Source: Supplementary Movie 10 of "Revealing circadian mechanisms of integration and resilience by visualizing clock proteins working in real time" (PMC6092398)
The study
The authors use high-speed atomic force microscopy (HS-AFM) to film purified circadian clock proteins of the cyanobacterium Synechococcus elongatus. KaiC forms a six-subunit ring with two stacked tiers, CI (N-terminal) and CII (C-terminal); it hydrolyses ATP and phosphorylates and dephosphorylates itself.

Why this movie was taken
It belongs to a set showing KaiC alone, without KaiA, in buffer with 2 mM ATP. Here wild-type KaiC, 32% phosphorylated, is viewed from the CI side; the paper obtains this orientation by attaching KaiC to bare mica, with CII facing the surface. Companion movies show mutants that mimic other phosphorylation states, and slower frame rates. There is no fluorescent label: the image is a surface height map in false colour, with brighter meaning higher. Single close-up view; parts of neighbouring objects can appear at the edges. Recorded at 5 frames per second; the printed clock runs from 0 to 76.4 s. Opening title text overlays the image. Scale bar 3 nm.

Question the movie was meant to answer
Does the shape or subunit arrangement of a KaiC hexamer, seen from the CI side, change over time in the presence of ATP, and if so how?

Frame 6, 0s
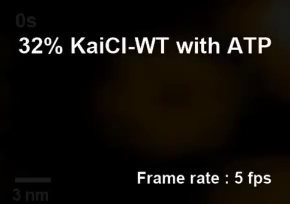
KaiC, the core of the cyanobacterial clock, is a hexamer that holds ATP at the interfaces between neighbouring subunits in both of its tiers. From other work, CII adds and removes phosphates at Ser431 and Thr432, with KaiA promoting phosphorylation through the CII tails. CI is a very slow ATPase and later provides the binding site for KaiB, so its shape matters for how the phosphorylation state is passed on to partner proteins. Here KaiC is alone with ATP and 32% phosphorylated, a population average that does not tell us the state of this particular hexamer. The movie asks whether its CI ring holds one arrangement or changes shape. Wild-type KaiC hydrolyses only about 15 ATP per subunit per day, so few, if any, turnovers are expected in one hexamer within 76 s; fast changes would more likely be thermal flexing than hydrolysis strokes.

At the start the hexamer appears assembled and lying flat, CI face up: a rounded particle roughly 12 nm across with a lower centre, as expected for a ring around its pore. Parts of probable neighbouring molecules lie at the edges. The title fade-in leaves the image too dark to resolve six subunits or judge symmetry, and one frame cannot show motion.

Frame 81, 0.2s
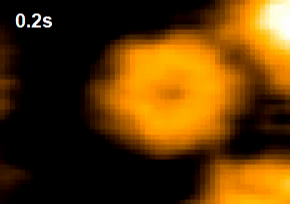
KaiC's CI tier holds together as a closed ring across this first scan interval. With the title gone, a nearly continuous rim surrounds a central depression in both scans, with no gap where a subunit might have separated and no loss of part of the wall. That fits other work showing that ATP bound between neighbouring CI domains holds this tier together as a hexamer. The six subunits still cannot be counted, so the ring's symmetry remains open.

The depression looks smaller and shallower at 0.2 s, and the outline is slightly smoother. CI loops around the pore may have flexed, but the tip cannot reach deep into so narrow a hole and one scan can differ from the next by noise, so this is not yet a conformational change. Hydrolysis is an unlikely cause: at the known rate, a whole hexamer would turn over roughly one ATP every 16 minutes. The overall brightening is only the fade-in, not a rise in protein height.

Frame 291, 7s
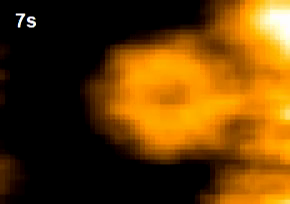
KaiC's CI tier stays a closed ring around its pore for the full 7 s. The pore's apparent width and depth vary back and forth without a trend, so the shallower centre at 0.2 s was within ordinary scan-to-scan variation and does not mark a CI loop movement. The outline is repeatedly six-cornered, as at 1.4, 3, 4.6 and 5.4 s, with corners returning in the same directions. They probably mark the six CI domains, although no gaps separate neighbouring subunits.

The arc toward the lower neighbour stands higher in short bouts, near 2, from 3.6 to 4.2 and from 5.8 to 6.4 s, and the rim is close to even between them, as at 4.6 and 5.4 s, and again at 7 s. CI domains rising or the hexamer tilting on the mica could do this, but the raised arc often has a straight edge along the scan lines, so tip or line-to-line height error is at least as likely.

Material beside the ring touches it at 0.4 and 1.8 s, leaves a gap by 2.4 to 2.6 s, and nearly merges with the rim by 7 s. This is probably another molecule drifting on the mica; it could jostle KaiC or blur its edge, so distortion on that side is weak evidence of an internal, ATP-linked change.

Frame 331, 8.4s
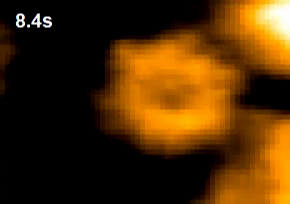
KaiC's CI ring keeps its place on the mica while a loosely held neighbour comes and goes, and it survives an abrupt apparent loss of height. At 7.2 s the hexamer almost drops from view, leaving only the top of its crest still encircling the pore; it is low again at 7.4 s and back to full height at 7.6 s. Its surroundings fall with it, and a very tall object stands beside the ring in both low scans. A shifted height baseline therefore explains this better than collapse or subunit loss, since six CI domains would hardly separate and reassemble in place within 0.4 s.

The neighbour touches the rim at 7.8 s, has left a clear gap at 8 and 8.2 s, and similar material is back at 8.4 s from a different side. Such jumps within one or two scans suggest weakly adsorbed protein diffusing on the mica, not a stable partner. The wall exposed at 8 s is intact, so the extension at 7 s came from contact or blurring with the neighbour, not from a CI domain swinging outward.

The angular outline returns at 7.4, 8 and 8.2 s, with shallow notches that may lie between CI domains. One arc stands higher at 7.6 and 8.4 s but not in between, so no lasting asymmetry is established.

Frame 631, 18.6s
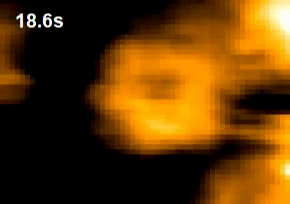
KaiC's CI ring stays closed around its pore, but it becomes lopsided for several seconds. The arc toward the lower neighbour, already higher at 8.4 s, flickers up at 9.2, 11.2 and 11.6 s. The rim is then close to even from 12 to 13.8 s. From 15 to 18.6 s the same arc leads in every scan, most strongly at 16.6 to 16.8 and 17.6 s, so this is a sustained bias and not a chance return.

At 16.6 and 16.8 s the opposite side is low while this arc is high, which would suit a small rocking of the whole hexamer on its CII face; lifting of one or two CI domains would look similar. However, the raised arc often has a straight edge along the scan lines, clearest at 15.6 s, so a height error building up from line to line may produce part or all of it. Contact with the mobile neighbour is not required, because a clear gap separates them in most of these scans.

The six corners keep their directions and the pore varies without a trend. Nothing here shows an ordered, ATP-driven cycle, and phosphorylation cannot be read from height.

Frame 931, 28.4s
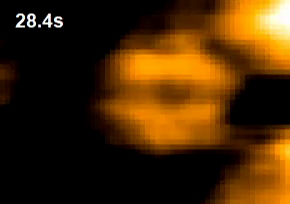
KaiC's CI ring loses its sustained lopsidedness, and its high side then swaps back and forth around a closed, six-cornered hexamer. The arc that stood high at 18.6 s yields to the opposite one at 19.4 s, leads again at 20.2 and 20.8 s, and has levelled at 21.8 s. The opposite arc then leads at 22.4 and 22.8 s, reverses within one scan at 23 s, and leads once more at 25 s and from 28.2 to 28.4 s. The rim between 25.2 and 27 s is nearly even.

These reversals follow no order and do not track the mobile neighbour, which is close at 23.4 s and well away at 25.2 s. Slight rocking on CII or flexing of CI domains could produce them. The high and low bands often run straight along the scan lines, as through the pore at 28.4 s, so line-to-line height error is a strong alternative.

The blunt corners are especially clear from 23.2 to 28 s and keep the same six directions, as expected if ATP-filled interfaces hold the domains together. The lower ring at 26.8 s accompanies lower neighbours, so it is probably a baseline shift. No ordered cycle has appeared.

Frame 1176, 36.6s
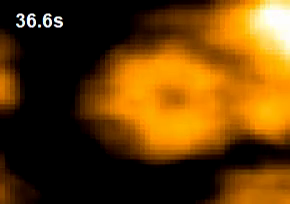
KaiC's CI ring stays a six-cornered, closed hexamer through an interval that includes a momentary near-disappearance. At 30.2 s almost nothing of the ring remains except part of the arc toward the upper neighbour, and the other molecules around it vanish or shrink too. By 30.4 s all six corners' worth of wall is back in place. A shared, one-scan loss is best explained by a dropped height baseline, not by CI domains dissociating and reassembling; no tall object is visible nearby to account for it.

The arc raised at 28.4 s is still high at 28.6 s and has levelled by 29.8 s. That same side leads again at 30.8 and 31.4 s and less often later, so brief rocking, flexing or line-to-line height error remain possible. The corner away from the mobile neighbour reaches farther at 31.2 and 33 s; slight flexing of CI's outer edge or loosely attached material could do this.

At 35.4 s a low channel seems to cut from the pore through one wall, but it lies along the scan lines and the wall is whole at 35.8 s, so there is no good evidence that a CI interface opened. Loose protein bridges to the rim near 32.2 to 33 s, separates, and touches it again by 36.6 s without displacing the hexamer.

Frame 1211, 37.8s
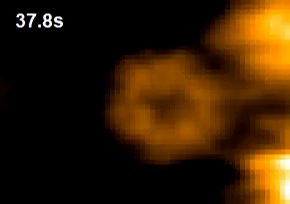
KaiC's CI ring keeps six domains' worth of wall closed around its pore while the protein beside it rearranges. The neighbour touching the rim at 36.6 s is separated by a gap at 37 s, breaks into scan-line streaks at 37.6 s, as expected if it moved during the scan, and has largely gone from beside the rim by 37.8 s. A much taller object then stands just beyond, either the same material relocated or another loose molecule; the ring is not displaced.

The hexamer seems to swell at 37.2 and 37.4 s, with a nearly filled pore, then shrink with a wider pore by 37.8 s. This is probably not CI opening and closing: the molecule on the far side brightens and fades in step, so a shifting height baseline, perhaps biased by the tall arrival, can hide or reveal low edges. The rim at 37.6 s is uneven, so slight flexing remains possible, but its compact outline returns one scan later.

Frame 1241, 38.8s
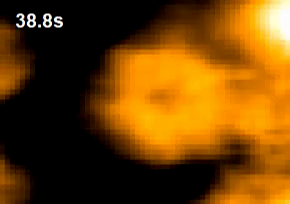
KaiC's CI ring stays a closed hexamer in the same place while the loose protein beside it returns and touches the rim. Tall material stands next to the ring at 38 and 38.2 s with a gap still between them. The gap narrows at 38.6 s and is bridged along part of the rim at 38.8 s. The return within a second again suggests weakly adsorbed protein moving on the mica, not a stable partner.

At 38.2 s the ring is clearly six-cornered around an open pore. The corner on the side away from the neighbour also shows at 38 and 38.8 s and lies in the same direction as in earlier scans, so it is probably a standing vertex of the hexamer and not a domain newly leaning outward. One arc stands highest at 38 s but has largely levelled by 38.2 s, suggesting brief rocking or flexing, or height error along the scan lines.

The ring looks lower again at 38.2 and 38.4 s and recovers by 38.6 s, in step with the molecule on the far side, which supports the baseline explanation over ATP-driven swelling.

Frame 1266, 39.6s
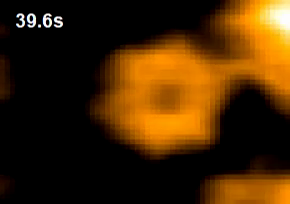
KaiC's CI ring stays closed and in place, and the vertex away from the mobile neighbour varies slightly in reach, as CI's outer edge might when it flexes. That corner is modest at 39 s, projects farther at 39.2 s, is drawn in by about half a nanometre at 39.4 s and projects slightly again at 39.6 s. The vertex has been present in earlier scans, so only its reach is changing. A change this small and brief suits thermal motion better than hydrolysis, but tip error along the scan direction or loosely attached protein could also produce it.

The neighbour withdraws: it is cut off along a scan line at 39.4 s, as if it moved during the scan, and by 39.6 s most of the contact is open, with a narrow bridge remaining. The uncovered wall is intact, so contact had not pulled a subunit away. The pore varies in shape but stays enclosed.

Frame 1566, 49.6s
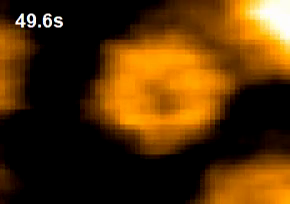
KaiC's CI ring stays a closed hexamer and does not visibly turn on the mica, so its CII face is probably held firmly. Its corners keep returning in the same six directions, clearly at 44.2 and 46.4 s, and about six surround an open pore even when the ring looks low at 44.6 s. The corner away from the mobile neighbour changes in reach but remains one of these vertices.

The closest contact so far comes at 41.6 and 41.8 s, when a neighbour with its own low centre is joined to the rim. It may be another KaiC hexamer, but the ring-like form is lost by 42.2 s, so its identity is uncertain. KaiC's own wall remains around its pore. Loose protein bridges to the ring again at 43 s, where the raised arc follows the scan lines, so contact or tip tracking explains it better than lifted CI domains.

At 44.6 s the ring looks low and compact as tall material stands nearby, again suggesting a baseline shift; it has largely recovered by 44.8 s. At 46.8 and 49 s low bands run through the pore along the scan lines, with the wall intact afterward. The pore looks slanted at 49.6 s, but no ordered, ATP-driven sequence emerges.

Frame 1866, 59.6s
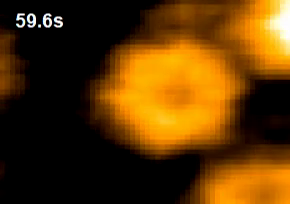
KaiC's CI ring stays a closed hexamer through both the strongest one-sided rise so far and another apparent collapse. At 51.6 s the arc toward the upper neighbour jumps well above the rest within one scan of a nearly even rim; it falls by half at 51.8 s, has gone by 52 s and rises again, less strongly, at 52.6 s. The raised patch has straight edges along the scan lines, so tip error or protein passing over the ring is as likely as a lifted CI domain. Smaller reversals follow around 58 and 59 s without an ordered sequence.

At 54.8 s only the top of CI remains visible, still encircling the pore, and the ring is low until 55.2 s before regaining full height at 55.4 s. Neighbours fade with it and very tall material stands beside it, so a baseline shift fits better than loss and return of six domains. The wide-looking pore is then just a floor that has fallen below the visible range.

The slanted pore of 49.6 s also proves temporary. The standing corner narrows to a spike at 53 and 54 s, then blends into a rounder outline by 56.2 s; loose protein could mimic a flexible CI edge there. A neighbour bridged weakly to the rim shows a slight central dip at 59.6 s, so it is possibly another KaiC hexamer; the wall facing it remains intact.

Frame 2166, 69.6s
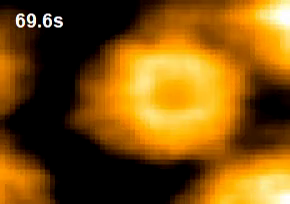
KaiC's CI ring stays a closed hexamer, and its wall now shows as a continuous raised crest around the pore, with lower shoulders outside it. From about 65.4 s the whole particle looks taller and stays so through 69.6 s, but the pore floor and neighbouring molecules rise too. The drop from crest to pore floor hardly changes, and the wall's outline at a fixed depth below the crest stays the same size. This is therefore mostly a height-baseline shift that also reveals more of the low flanks, not ATP-driven swelling.

Within the crest, the high side swaps: the arc toward the upper neighbour leads at 65 and 66.2 s, the opposite arc leads at 62.4, 66.8 and 68 s, and the rim is nearly even at 69.6 s. That reversal suits slight rocking on CII or thermal flexing of CI domains, though line-to-line height error remains possible.

The standing corner seems to lengthen into a low spike at 68 and 69.6 s, but at a fixed depth below the crest its reach there is ordinary. The higher baseline exposing a low flank, perhaps with loose protein, is the likelier cause. The neighbour's central dip is no longer clear, weakening my identification of it as another hexamer.

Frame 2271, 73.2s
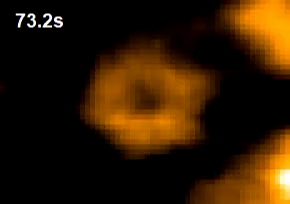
KaiC's CI ring stays a closed hexamer and keeps redistributing height around its rim. The arc toward the lower neighbour is slightly high at 70.8 s, nearly level with the rest at 71 s and high again at 71.8 s; the wall is even at 72 s and surrounds a round pore at 72.6 s. These returns within one or two scans suit thermal flexing, slight rocking on CII or line-to-line height error; they give no evidence of a hydrolysis stroke.

By 73.2 s the ring abruptly looks lower, with a deeper pore and about six blunt corners, one of the clearest views of its six-domain plan. The surrounding molecules lose their low flanks too, and a very tall spot stands on a nearby one, so this is probably a height-baseline shift, not CI opening. The ring also sits about 2 nm away from the neighbours it had been bridged to, a displacement already present at 73 s while it was still tall. The upper neighbour seems to shift the same way, so scan drift is likelier than KaiC sliding on the mica, though a small tilt remains possible.

The standing corner's apparent spike varies from scan to scan while the ring is tall, but its low flank shows no steady shortening. Loose protein, a flexible CI edge and the raised baseline cannot be told apart.

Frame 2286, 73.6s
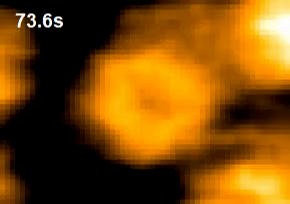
KaiC's CI ring keeps its closed, six-domain form, showing that the low, open-looking ring at 73.2 s was not a CI rearrangement. By 73.4 s the hexamer looks tall again, but its neighbours and the low material bridging to them reappear in the same scan, which strengthens the height-baseline explanation over ATP-driven opening and closing.

At 73.4 s CI's crest is angular, with two opposite arcs slightly higher and the standing corner drawn into a spike. By 73.6 s the crest is rounder and more even, and that corner is blunt although the ring still looks tall. A flexible CI edge could retract this quickly, but loose protein or tip error could look similar. The shallow pore probably reflects limited tip access or the changed baseline.

The pore jumps toward the bridged neighbours, then partly back, while the surrounding molecules shift with it on the return. This supports scan drift, with KaiC still anchored through CII.

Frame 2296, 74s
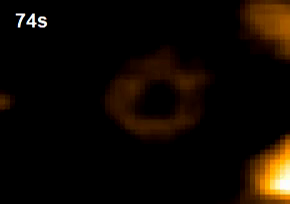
KaiC's CI crest stays closed through another abrupt apparent drop, and no domain is lost from the ring. At 73.8 s the wall is a distinct raised crest, highest beside the standing corner, which has drawn out into a spike again, and along the adjoining arc. By 74 s that arc no longer stands above the rest and the corner has dropped from view. A thermal rock on CII or a flexing CI domain could relax within one scan, but the height shift at 74 s prevents a firm reading.

That drop is probably another baseline shift, as at 73.2 s: neighbours fade and the low bridges vanish while a very tall spot stands on the lower neighbour. It leaves only the top of CI visible, and this still encircles the pore, so the domains sit at broadly similar heights, though the wall facing the neighbours is faintest. The pore looks wide because its floor falls below the visible range; this is no evidence of ATP-driven opening.

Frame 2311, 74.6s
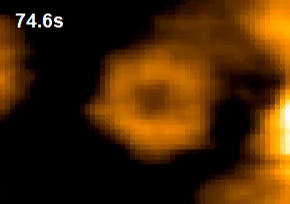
KaiC's CI ring comes through the most extreme apparent loss yet as a complete hexamer, so the domains never separated. At 74.2 s only one arc and a faint opposite one remain visible. The stronger arc ends abruptly along the scan lines, as expected if the height baseline dropped further during the scan. By 74.4 s the whole wall is back around the pore, and its neighbours and the bridges to them rise with it. Six CI domains would hardly dissociate and reassemble in place within one scan.

The arc nearest the lower neighbour stands highest at 74.4 s, with two peaks that may be adjacent CI domains, and is only slightly raised at 74.6 s, consistent with brief flexing or rocking on CII.

The standing corner, hidden at 74 s, is a spike again at 74.6 s, so it probably lies below the crest. A very tall spot is present then too, although the ring looks tall; such spots therefore do not by themselves explain the apparent drops.

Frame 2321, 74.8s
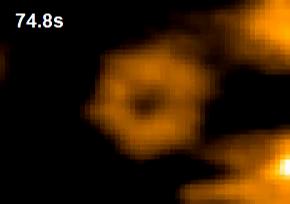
KaiC's CI ring stays closed and anchored through CII while the loose protein around it rearranges. The very tall material beside the ring now lies several nanometres farther along the mica, while the hexamer's outer wall and standing corner hardly move. Scan drift, which I favoured for the shifts at 73.2 to 73.6 s, therefore cannot explain this one; weakly adsorbed protein hopping between scans, or a molecule sliding under the tip, fits better. A gap opens along one side of the ring as low material comes to touch the wall farther round, without breaking or displacing it.

The crest is now nearly even and the outline angular, so the slightly raised arc of 74.6 s did not last. The pore looks smaller, deeper and off-centre toward the standing corner. CI domains or pore loops may have flexed, but the far molecule fades too, so a modest baseline drop probably accounts for the depth. Nothing here points to an ATP-driven step.

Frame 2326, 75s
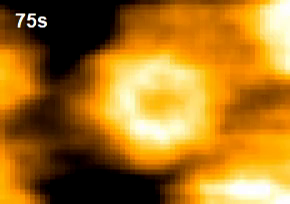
KaiC's CI tier remains a closed hexamer, and its apparent jump in height is shared with everything around it. The crest, the pore floor and the molecules on every side rise together within one scan, and the drop from crest to pore floor barely changes, so a height-baseline shift explains this far better than ATP-driven swelling. The same shift exposes low material between the ring and its neighbours. The gap I described as opening at 74.8 s may therefore have been partly low protein dropping below the visible range, not protein leaving.

Within the crest, the wall facing the mobile neighbour is slightly lower than the rest, but no single arc stands out as it did at 74.4 s. The difference is small enough for tip noise or a slight tilt, and gives no sign of a CI domain stepping upward. The pore is back near the ring's centre, so its off-centre position did not last. The standing corner now broadens into a low shoulder, probably CI's outer flank plus loose protein.

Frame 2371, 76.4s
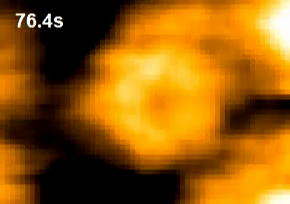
KaiC's CI tier ends the movie as it began, a closed ring around one pore, with fluctuations that reverse within a scan or two. The tall crest of 75 s has already dropped by 75.2 s to a lower, nearly even ring with blunt corners. The low bridges drop too, which suits a baseline shift, though a real settling of CI cannot be excluded. The standing corner is drawn out at 75.2 and 75.8 s and blunter at 76.2 s.

At 76 s the pore looks displaced toward the neighbours and the rim is notched, but the wall is whole at 76.2 s, so a CI interface probably did not open. The arc toward the lower neighbour is then highest, yet the opposite arc stands higher at 76.4 s. Slight rocking on CII or thermal flexing could do this, but the raised arc's straight edge along the scan lines at 76.2 s also allows tip error.

Over 76 s, then, this hexamer shows no lasting rearrangement or ordered ATP-driven cycle from the CI side. Slow or rare hydrolysis-linked changes, and movements within CII, remain untested.

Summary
KaiC's CI domains form one tier of a double-ring hexamer; in other work, ATP assembles and holds the hexamer (PMC3823767). From 0 to 76.4 s the CI ring stays closed around its pore, displaced by no more than about 2 nm and without turning, presumably anchored to the mica through CII. Its blunt corners keep the same six directions throughout, and the wall's mean radius at a fixed depth below the crest stays 4.6–4.7 nm.

Height shifts around the rim: the arc toward the lower neighbour leads in every scan from 15 to 18.6 s, the opposite arc is favoured from about 27 to 31.8 s and jumps at 51.6 s, and many reversals take a single scan. Thermal flexing or rocking on CII is possible. However, the imbalance lies mainly across successive scan lines, and opposite walls rise together along the same lines, so line-to-line height error probably contributes much of it. The ring nearly vanishes at 7.2, 30.2, 54.8 and 74–74.2 s and looks tall from about 65.4 to 72.6 s; neighbours change with it and the depth from crest to pore floor stays similar where both are visible, so these are baseline shifts.

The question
This movie answers the question partly. Subunit arrangement does not change lastingly: the ring is six-cornered and closed early and late, and apparent breaks (30.2, 35.4, 74.2 and 76 s) are whole within one or two scans. Rim height, corner reach and pore outline fluctuate reversibly, without an ordered sequence or net change in size. At roughly 11–15 ATP per subunit per day, few or no turnovers are expected here. In other work the CI ring does rearrange with hydrolysis and phosphorylation state while remaining a hexamer (PMC5995851), so slow or rare changes are not excluded. With one hexamer of unknown phosphorylation state, no ATP-free comparison and no view of CII, the movie cannot tell whether ATP causes the fluctuations.

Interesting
1. The tilt of the rim has a slow part, lasting about 4 s from 15 to 18.6 s, beneath fast reversals. A hexamer resting on CII in two slightly different poses could do this; slow drift in the height baseline could too. Confidence: moderate that it is sustained, low on cause. Test: rotate the scan direction; a real tilt should stay with the molecule, an error with the scan lines.

2. The corners come and go in sharpness but not in direction. The corner away from the mobile neighbour looks like a spike at times (53–54 and 73.4–75.8 s), yet its reach varies by only about 0.2 nm, like the other free corners, so it does not establish an unequal hexamer. In a companion movie, the mutant mimicking full phosphorylation shows more separated lobes. Confidence: high for six fixed directions, low for flexing. Test: compare many hexamers of each phosphomimic at equal force and scale, with ATP and a non-hydrolysable analogue.

3. Protein repeatedly touches and leaves the rim (7–8.4, 36.6–39.6 and 58–59.6 s), and at 41.6–41.8 s the joined neighbour has its own low centre. Weak KaiC–KaiC contacts might precede subunit exchange, but crowding on mica is likelier, no exchange is seen, and exchange of CI subunits needs ATPase activity in other work (PMC11957059). Confidence: high for contact, low for function. Test: vary density and follow exchange between differently labelled hexamers in solution.

